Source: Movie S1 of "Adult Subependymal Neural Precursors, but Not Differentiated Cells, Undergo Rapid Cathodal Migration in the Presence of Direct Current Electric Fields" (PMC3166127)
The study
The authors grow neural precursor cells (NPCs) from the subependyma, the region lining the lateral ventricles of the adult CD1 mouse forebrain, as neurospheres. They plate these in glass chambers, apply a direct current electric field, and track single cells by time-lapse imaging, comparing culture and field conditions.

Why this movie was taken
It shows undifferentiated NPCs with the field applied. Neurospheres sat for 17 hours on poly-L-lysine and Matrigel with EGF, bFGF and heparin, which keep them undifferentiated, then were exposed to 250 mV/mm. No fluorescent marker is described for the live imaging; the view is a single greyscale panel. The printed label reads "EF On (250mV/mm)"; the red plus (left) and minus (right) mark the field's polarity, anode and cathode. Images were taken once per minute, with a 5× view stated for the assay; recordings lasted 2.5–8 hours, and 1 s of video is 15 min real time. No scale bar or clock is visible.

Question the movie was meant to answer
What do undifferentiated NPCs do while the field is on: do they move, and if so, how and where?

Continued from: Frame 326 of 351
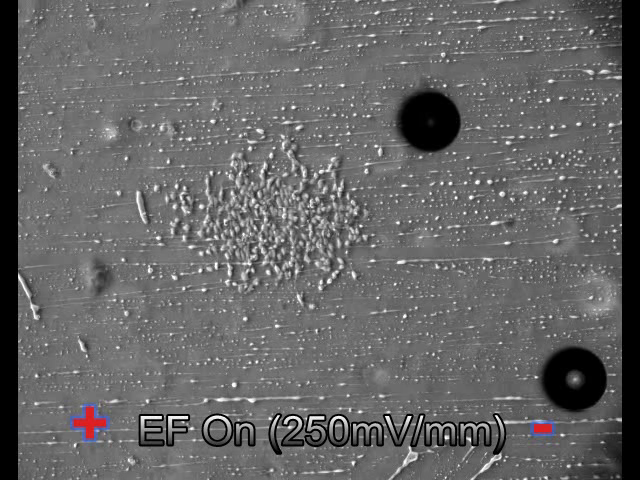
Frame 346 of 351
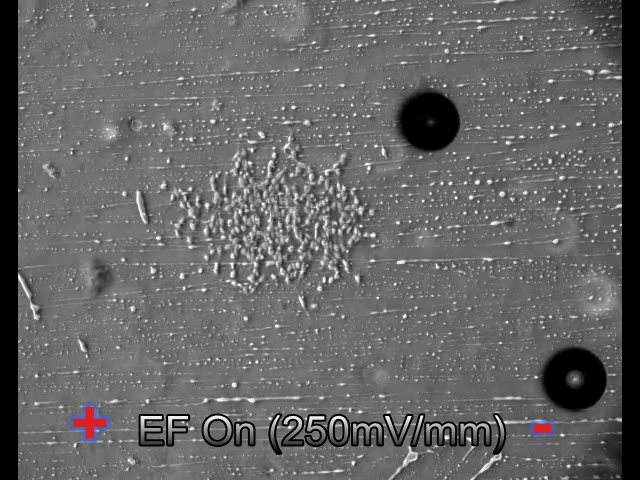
The precursors are still travelling toward the cathode near the end of the recording, nearly six hours in if frames are one minute apart, so the response has not visibly faded under the continuous field. Over about 20 minutes both colony margins and the freed rear cells gain roughly half a cell body past fixed matrix beads, and the cell far ahead gains slightly less. Its rounded former partner lengthens and starts to advance again, so its stall was temporary.

The core opens again from cobblestone into short chains separated by gaps, many lying across the field, and the two rear clusters link into a similar zigzag chain. The spindle-shaped cell below the colony and the cell far ahead also lengthen obliquely or across the field without being crowded. A field effect on orientation remains possible, but unexposed precursors in a companion movie show a similar apparent bias, so this is weak evidence for it. Either way, cells need not point along their path; protrusion or adhesion is probably biased along their cathode-facing side.

At the lower cathode-facing margin, the curved chain loosens into separate bodies without clear daughters. Without a field-off period here, spontaneous motility and field-driven speed cannot be separated, but the shared direction strongly favours steering.

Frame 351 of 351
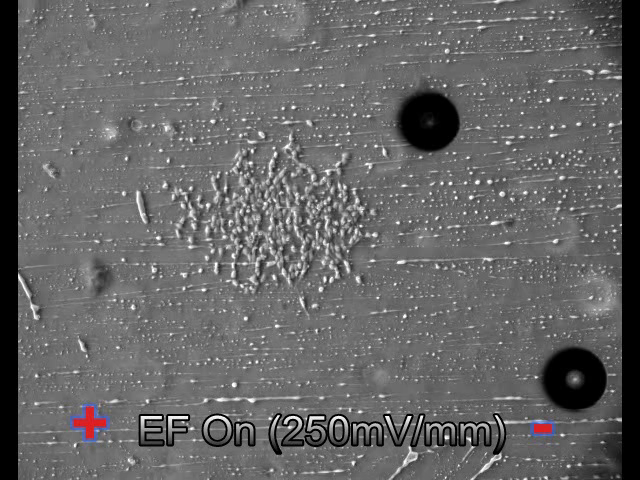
The precursors end the recording still being steered toward the cathode, although some five minutes is too short for much travel. The cathode-facing rim and the cells far ahead gain at most a small fraction of a cell body past fixed matrix beads, consistent with the slow pace seen throughout.

Local rearrangement is easier to see. In the lower core, gaps widen slightly between short chains lying mostly across the field, so neighbours are still making and releasing contacts as they travel. The spindle-shaped cell below the colony keeps its oblique shape.

Over nearly six hours, if frames are a minute apart, undifferentiated precursors moved persistently cathode-ward, both isolated and in contact, while changing shape and neighbours. This best fits individual cells sensing the field and crawling, probably through biased protrusion and adhesion. The long spindle-shaped cells on the anode side never joined in; they may be more adherent or in a different state. Reversing the field is the stronger test of steering, and in a companion movie precursors do turn back toward the new cathode when the polarity is switched.

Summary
Neural precursor cells kept undifferentiated by EGF and bFGF attach to Matrigel as a loose colony and, with the field on, crawl toward the cathode. The field probably makes ion flux and receptor signalling uneven around each cell, so that actin protrusion and adhesion are favoured on its cathode-facing side, but the movie shows only the resulting movement.

Times assume one frame per minute. A few cells edged toward the cathode within about 5 min, and by 20 min most isolated cells had shifted, including a free cell ahead of the rim. The attached cathode-facing rim barely moved in the first hour, so early steering was mixed with compaction, while cells drew in processes and became shorter and more distinct. From about 80 to 130 min the rim also advanced, and migration then continued without fading, if anything slightly faster, to nearly 6 h. The colony travelled roughly two-fifths of its starting width while its length along the field stayed similar. Neighbours repeatedly separated and rejoined, and a few elongated bodies never moved.

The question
Undifferentiated precursors migrate while the field is on, persistently toward the cathode, as isolated cells and as loosely connected neighbours. The direction is answered clearly. Frames 4 to 42 show onset, 84 to 127 show the front advancing as well as the rear, and 172, 261 and 351 show continued translocation past fixed matrix beads. Cells far ahead of the colony moved the same way, away from any contraction.

How they move is answered partly. Changing shapes and unequal progress fit active crawling, but no molecules are visible. This movie has no field-off or reversed period, so alone it cannot prove causation. Companion movies supply the test: without a field precursors jostle with almost no net drift, and when polarity is reversed they turn back toward the new cathode. Differentiated cells in the same field show almost no net movement.

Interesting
1. Many cells and short chains look longer across the field while travelling along it (frames 261, 346, 351). Orientation and migration may use separate pathways, but confidence is low: much of the same apparent bias occurs in the companion movie without a field, so relief shading probably contributes. Measure cell angles with fluorescent membrane labels, with and without the field, at low density.

2. The colony leaves behind a smooth rod, and a spindle-shaped body on the anode side stays put (frames 1 to 351). They could be differentiated or strongly adherent cells, or fibres. Differentiated cells in a companion movie also show almost no net displacement, which fits but does not identify them. Their immobility is clear, their identity uncertain; stain afterwards for nestin, GFAP, βIII-tubulin and nuclei.

3. Two cells ahead of the colony meet (around frame 106), travel together, then draw apart on a thinning thread and separate (frames 282 to 304), after which one advances while the other stalls for about 20 min. Equal exposure to the field therefore does not give equal speed, and contact does not fix partners. Meeting and parting are clear, though division cannot be fully excluded without a nuclear label; track labelled pairs and compare adhesion and cell-cycle state.

